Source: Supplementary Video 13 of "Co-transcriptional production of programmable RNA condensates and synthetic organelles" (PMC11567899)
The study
The authors design branched RNA "nanostars" with sticky arm ends, transcribe them from DNA templates with T7 RNA polymerase, and study how they assemble, in bulk and in cell-free "synthetic cells" (water-in-oil droplets).

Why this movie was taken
It tests nanostars with an added overhang that can connect to a protein-binding piece. Top row: binding piece omitted; bottom row: included. Left: nanostar A_YFP, with EYFP, ± YFP aptamer template. Middle: B_STV, with Alexa405-streptavidin, ± streptavidin aptamer template. Right: B_STV, with TexasRed-streptavidin, ± biotinylated DNA. Yellow is apparently EYFP and magenta Alexa405-streptavidin; red is malachite green bound to A; B's Broccoli/DFHBI signal is cyan elsewhere in the paper. The TexasRed colour is not confirmed. Epifluorescence, 30 °C, every 15 min for 10 h, then every 30 min. Clock (h:min:s) counts from imaging start, 1–2 h after mixing. Scale bars 50 µm. Some panels are black at the start or end, possibly because runs differ in timing (unsure). Display contrast may differ between panels.

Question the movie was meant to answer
How are the RNA and the protein distributed inside the droplets over time, and does the binding piece make a difference?

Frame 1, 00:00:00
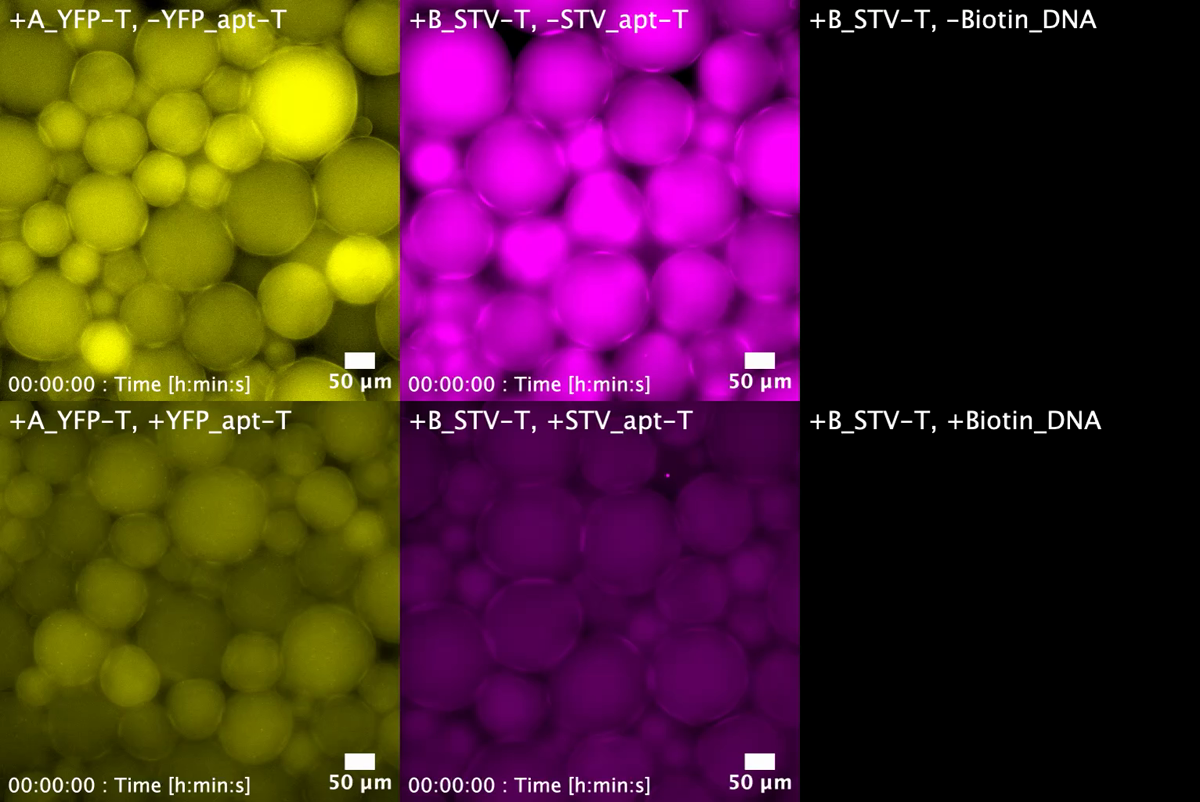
Each droplet is a cell-sized, water-in-oil reaction vessel in which T7 RNA polymerase copies DNA templates into RNA. The transcripts fold into branched nanostars, and as they accumulate, their sticky arm ends should pair with those of several neighbours at once, so that RNA separates from the surrounding solution as dense condensates. Nanostars A_YFP and B_STV also carry an overhang that can hold a protein-binding piece: an aptamer transcribed in the same droplet, or a biotinylated DNA strand. The piece should bridge protein to nanostar, so the test is whether protein enters the condensates only when it is present.

At this point, 1–2 h after mixing, EYFP and Alexa405-streptavidin are still spread through the droplet interiors, with or without aptamer template. Neither protein has gathered into a compact body, and no malachite green or Broccoli signal from the RNA stands out. Transcription has probably begun, but nanostars are presumably too few to condense visibly. EYFP differs between neighbouring droplets, perhaps through uneven loading or optical depth. Protein looks dimmer in the aptamer-containing samples, especially streptavidin, but display contrast may differ, so this is not evidence of binding. The TexasRed-streptavidin samples show nothing yet, possibly because their recordings start later.

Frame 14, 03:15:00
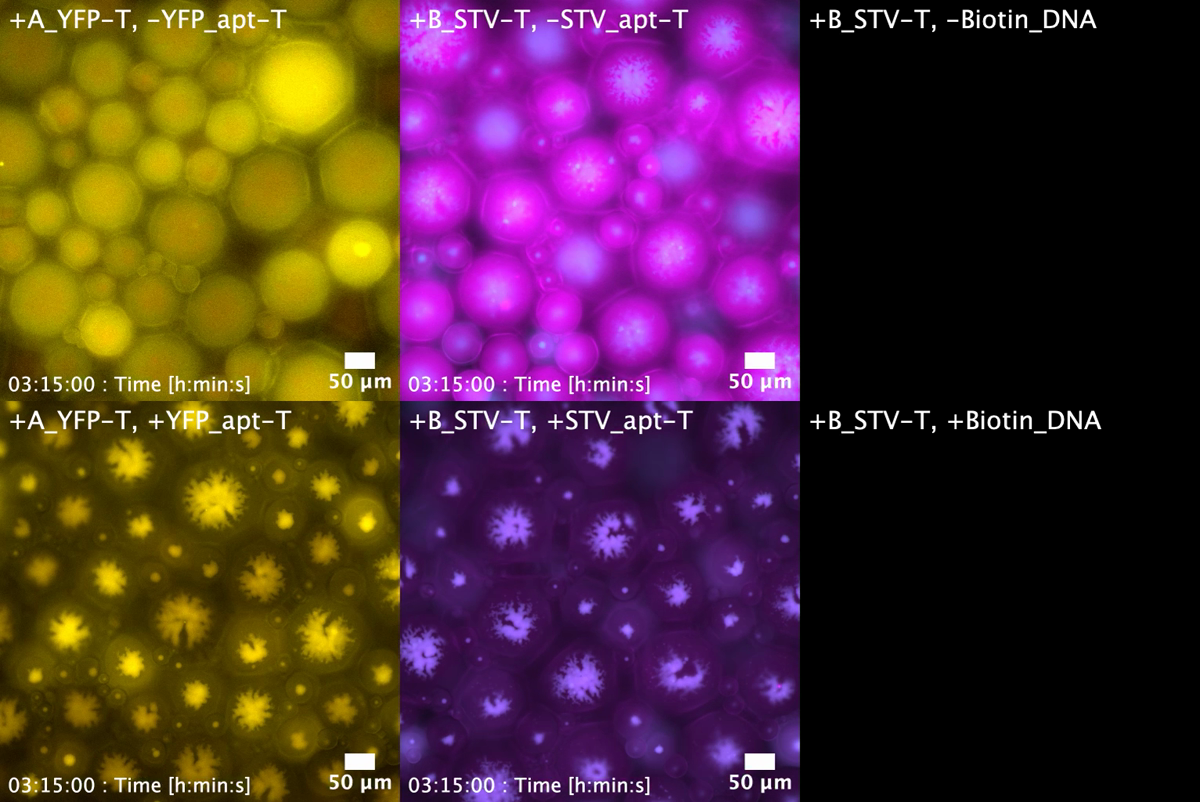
Enough nanostars have now been transcribed to condense, and where the aptamer is made, protein collects with them. With YFP aptamer, EYFP marks fine branched networks by 00:30; with streptavidin aptamer, streptavidin gathers in faint specks by 00:30 and in branches by 00:45. Both then thicken and pull into denser, spiky bodies, usually one per droplet, while the surrounding lumen loses protein. Probably small clusters collide and stick through their arms faster than they can fuse and round up, and continuing transcription and slow rearrangement fill the gaps.

Without streptavidin aptamer, B builds branched condensates just as early, seen in its Broccoli signal from 00:30, but streptavidin remains spread through the droplets. So the RNA can assemble without the aptamer, which seems to be what recruits the protein. Without YFP aptamer, EYFP also stays diffuse apart from a bright spot in one droplet; faint malachite green already gathers in clumps at the droplet centres, so A too is condensing, though the stronger EYFP nearly hides it. TexasRed samples still show nothing.

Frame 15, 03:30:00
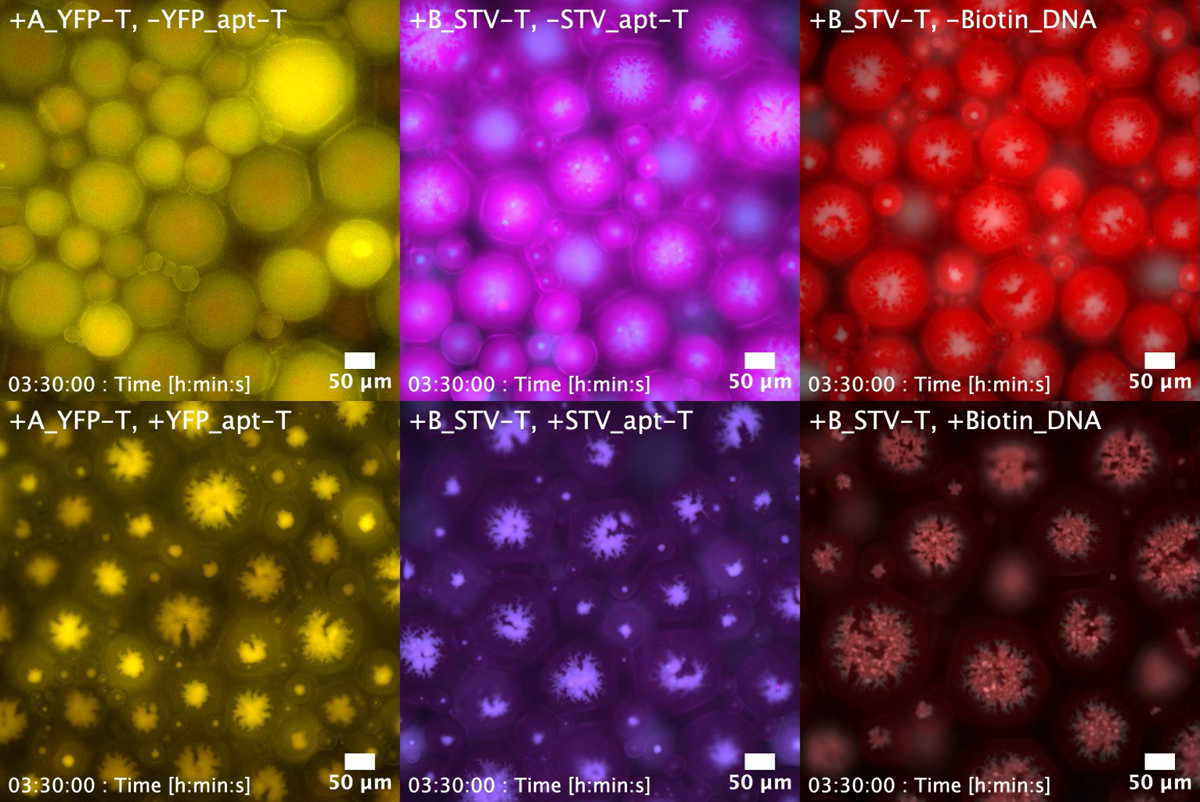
In the newly visible TexasRed samples, B has already condensed with or without biotinylated DNA, so these first images show an outcome, not the onset of assembly. If the red signal is TexasRed-streptavidin, protein without the linker still fills the droplet lumen around spiky, Broccoli-like condensates. With biotinylated DNA, the lumen is dark and streptavidin is concentrated in the condensates, so a DNA–biotin link seems to recruit it much as the aptamer does.

These condensates look more porous and speckled, with paler, protein-poor fringes. Probably the fixed supply of biotinylated DNA and streptavidin was captured early, and later transcripts added RNA with little protein at the edges. Streptavidin, which has four biotin sites, could also cross-link nanostars and slow their compaction, though these droplets are also larger on average.

The EYFP and Alexa405 samples barely change in shape over these 15 minutes, but their RNA signals still rise by roughly 6–12%, so transcription goes on inside bodies that have stopped spreading.

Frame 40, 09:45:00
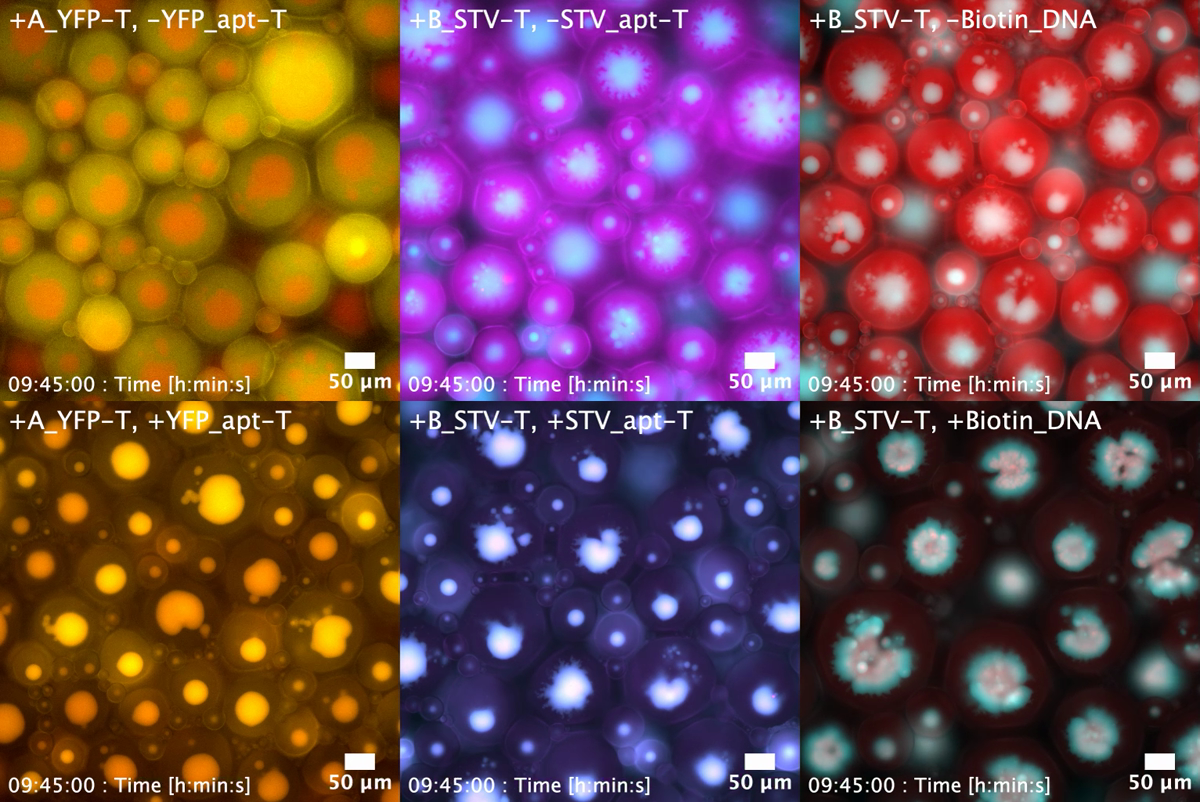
Transcription continues: the RNA signals climb for hours as the condensates fill in and round up, A's malachite green nearly tripling and B's Broccoli rising by about 70–100% since 03:30. With YFP aptamer, spiky bodies become mostly smooth spheres by about 07:45, small ones first, while several large ones keep a notch; EYFP and malachite green stay together. Arm pairs probably break and re-form, letting surface tension relax the network like a slow liquid. B relaxes less, and larger bodies keep spikes. Small satellites appear beside A bodies from about 05:45 and earlier in some B droplets, perhaps newly nucleated from late transcripts.

Without YFP aptamer, A's central malachite green condensates become distinct while EYFP stays diffuse; streptavidin likewise still fills the lumen without its linkers.

With biotinylated DNA, a Broccoli-rich, protein-poor shell grows around a streptavidin-rich core that stays uneven. This supports early capture of a finite linker supply, with little later mixing. Aptamer samples show no such distinct shell, perhaps because the aptamer is made alongside the nanostars.

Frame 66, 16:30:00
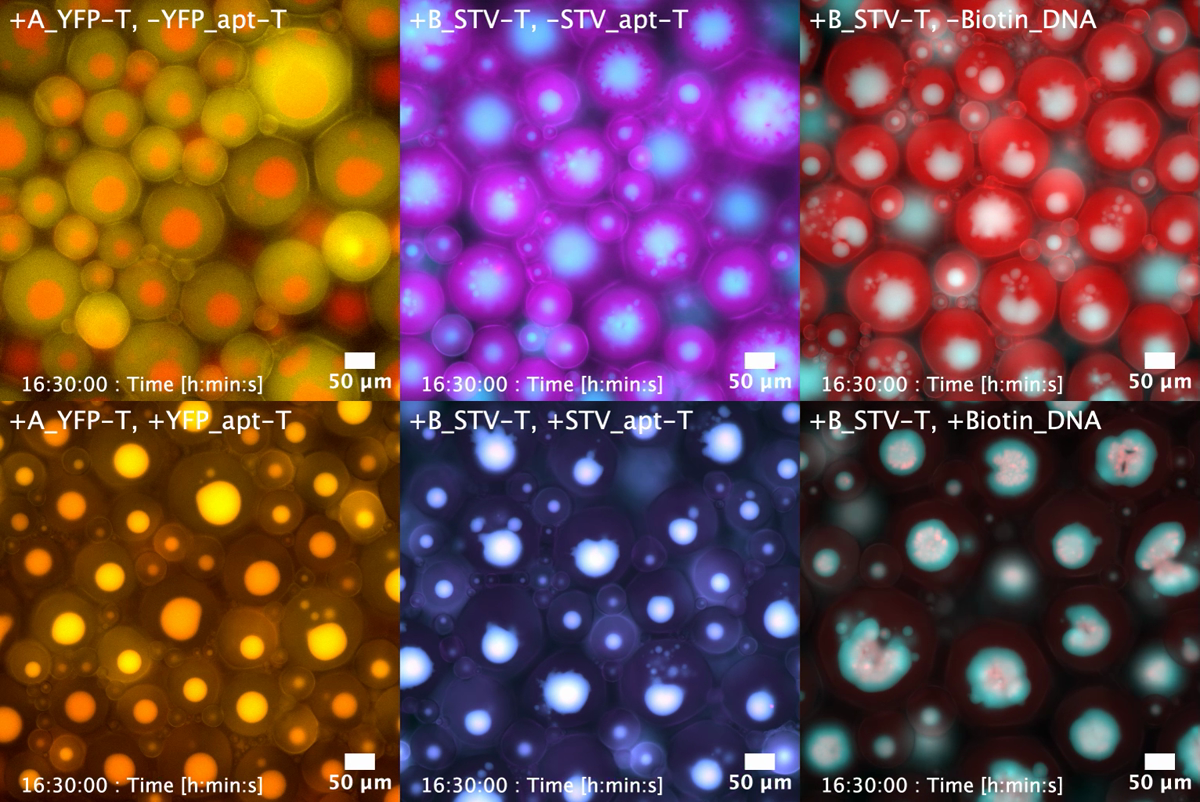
Reshaping now dominates over growth: the condensates change little in size while surface tension keeps rounding them. With YFP aptamer, A shows directly that it flows. A chain of beads touching the largest body at about 09:45 thickens into a broad neck by 12:00 and is almost flush by 16:30, and a bead beside a notched neighbour merges over the same hours. A fainter bead above the largest body stays separate. B with streptavidin aptamer also relaxes slowly: spikes shorten and ragged satellites become round beads, though larger bodies stay rough. B's Broccoli signal has levelled off and A's malachite green rises more slowly, which suggests that transcription has slowed, perhaps as nucleotides or polymerase activity run down.

With biotinylated DNA, the protein-poor shell smooths and some clefts narrow, but the streptavidin-rich core stays speckled. A fluid shell around a stiffer core fits the idea that streptavidin cross-links the nanostars, though slow exchange of the linker could also preserve the pattern.

Protein partitioning holds. Without a binding piece, EYFP and streptavidin remain in the lumen; unlinked Alexa405-streptavidin even dips by about 8% over B's bodies, as if compacting RNA displaces it.

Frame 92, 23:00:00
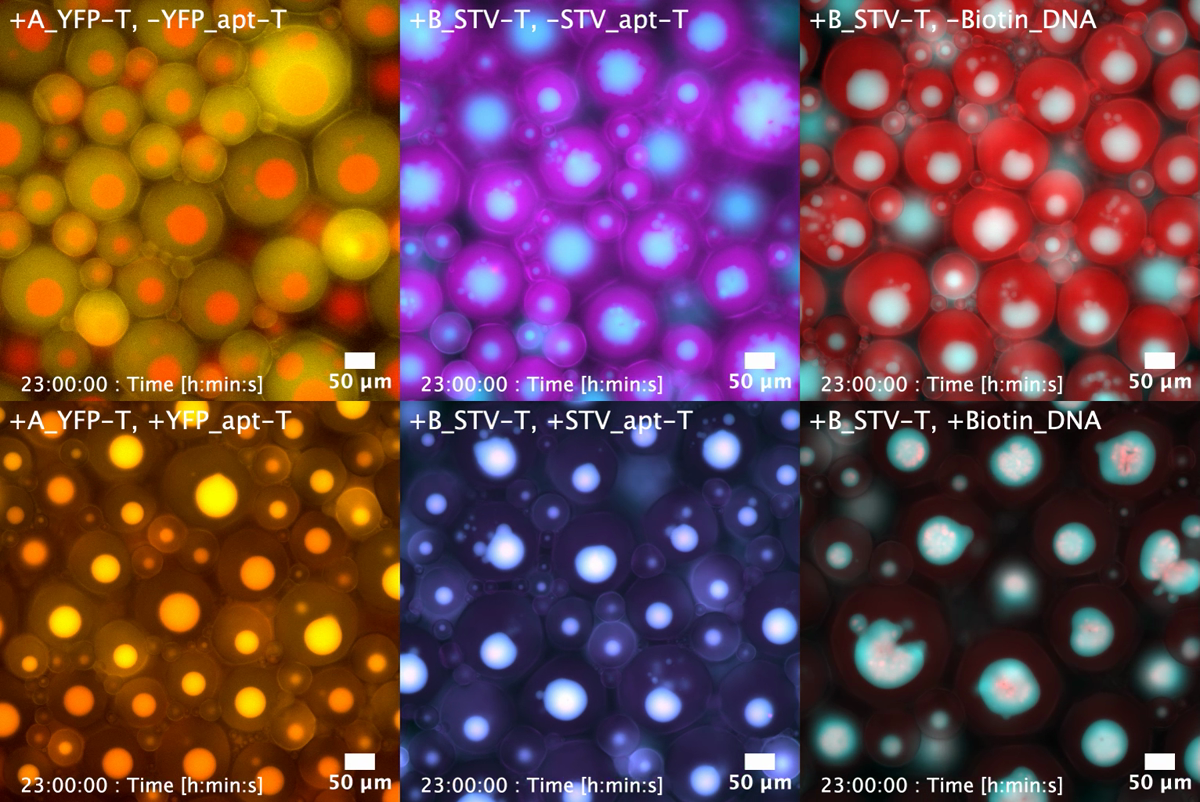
Surface tension is still rounding the condensates, and B now shows directly that it can flow. With biotinylated DNA, a protein-poor bead meets a larger body by about 17:30, forms a neck by 19:30 and is only a pointed shoulder by 23:00. Merging takes over five hours, as expected of a very viscous liquid whose arm pairs must break and re-form. The streptavidin-rich cores also yield: notches shrink and dark gaps fill, so my "stiffer core" means slower flow, not a solid. They stay speckled, though, and the largest body keeps a deep cleft.

Without biotinylated DNA, most spiky B bodies have become smooth and round, which fits streptavidin cross-links slowing relaxation, although larger linked bodies would also relax more slowly. Aptamer-bearing B is smoother too, so recruiting streptavidin does not by itself prevent rounding.

A with YFP aptamer is near-spherical but still merging: the bead above its largest body makes contact by about 21:00 and is only a low bump by 23:00. A's fusions therefore also take hours, though this smaller bead sinks in faster than B's.

Protein partitioning is unchanged: linked protein stays in condensates and unlinked protein in the lumen.

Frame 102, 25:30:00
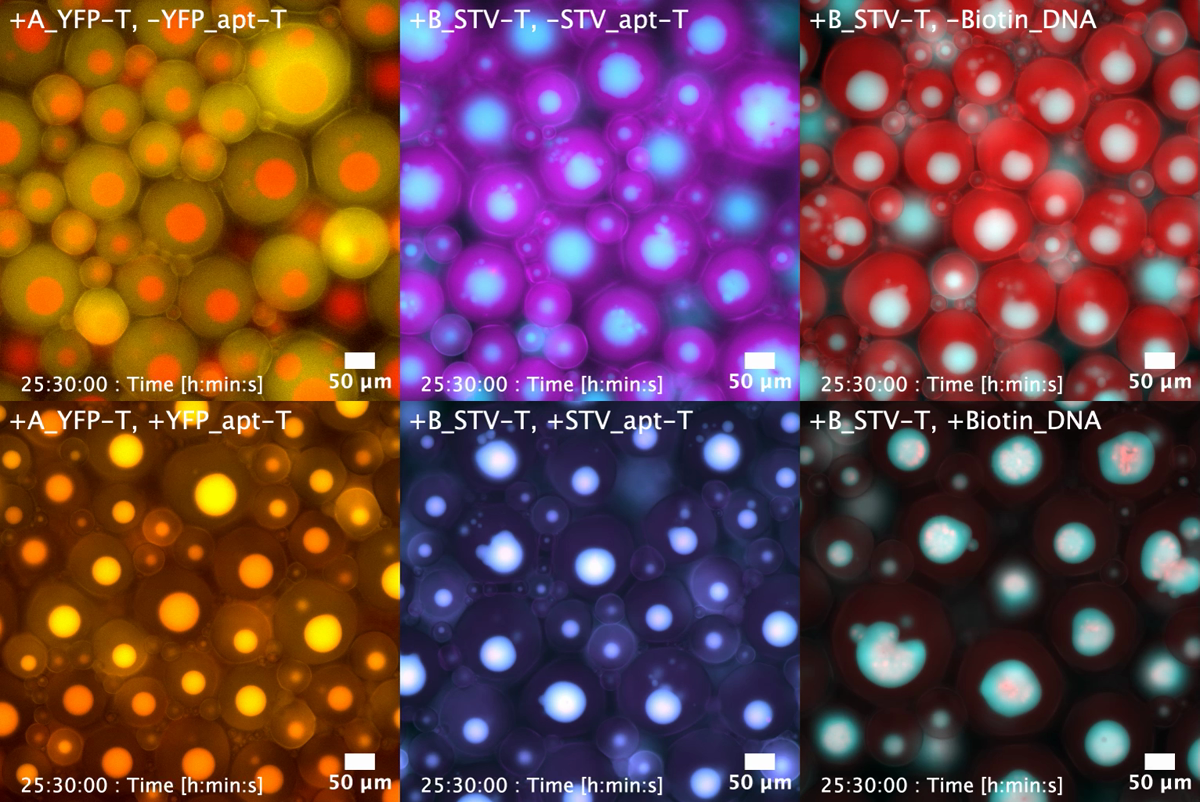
The system is near a plateau, with surface tension still removing the last irregularities from condensates whose size and brightness hardly change. In the largest A body with YFP aptamer, the bump left by its merged bead sinks into the sphere within roughly the first hour, so this RNA–EYFP material still flows after a day.

B with biotinylated DNA continues more slowly. The pointed shoulder left by the merged bead is blunter, and a second, smaller bead comes into view and rests against that body by about 24:30. The largest body smooths its ragged rim and draws its attached beads closer, yet it keeps the deep cleft and speckled core. Aptamer-bearing B also keeps some lobes and satellites. Larger bodies must move material farther to round up, and streptavidin cross-links may add resistance, so the lingering shapes do not show that the material has set.

Without a binding piece, EYFP and streptavidin still fill the lumen around the RNA. The lack of clear growth fits transcription having largely run down, though balanced synthesis and degradation would look the same.

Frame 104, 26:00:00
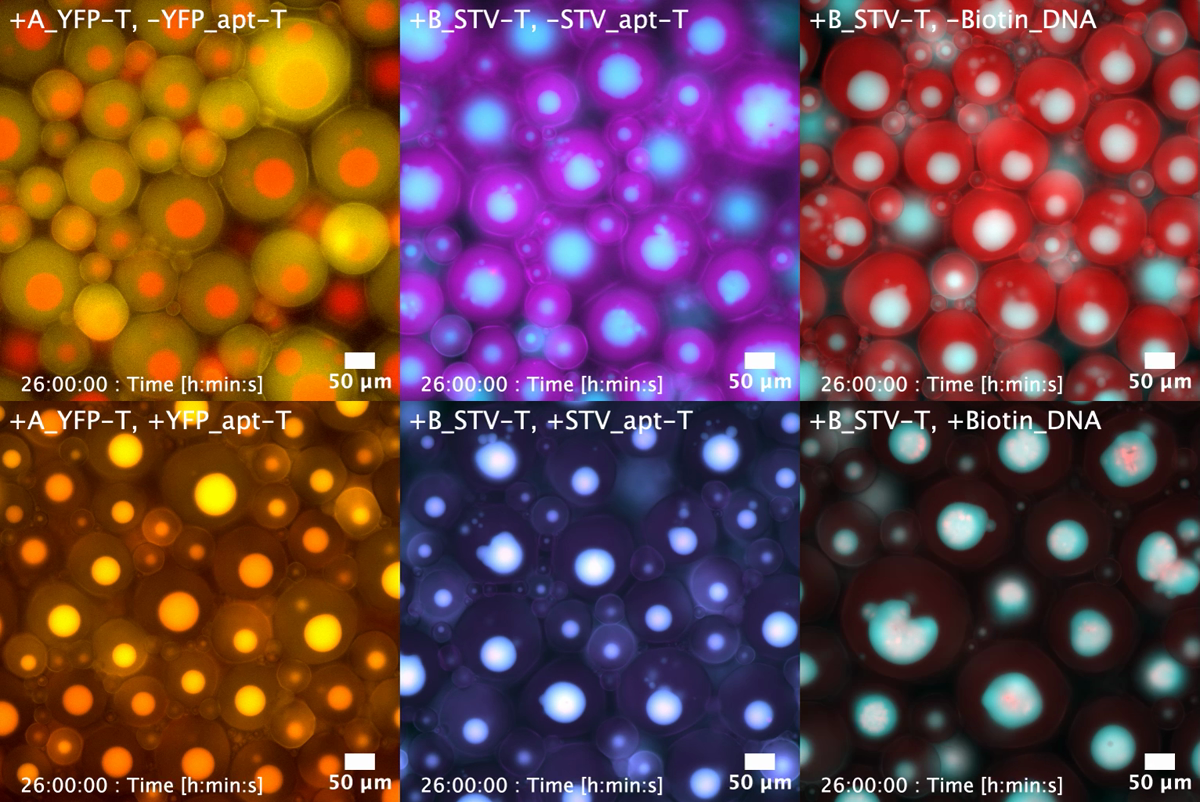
The RNA–protein system does not visibly change over this half hour. The condensates keep their size and brightness, linked protein stays with them, and unlinked EYFP and streptavidin still fill the lumen.

What moves is the packing of the droplets with biotinylated DNA: neighbouring droplets shift by different amounts, probably pushed by slow flow or settling in the oil. A without YFP aptamer only moves as one rigid field, which is the sample's position under the microscope and not droplet motion. Each condensate travels with its droplet, so these displacements are not condensate growth or migration. The largest streptavidin-bearing B body keeps its deep cleft, attached beads and speckled core as it is carried along, and the rounded shoulder and the small bead on its neighbour also persist. Such gentle movement hardly tests stiffness, but it shows the condensates hold together as coherent bodies. Half an hour is also short beside the hours B needs to relax, so retained shapes fit a very viscous liquid as well as a set gel.

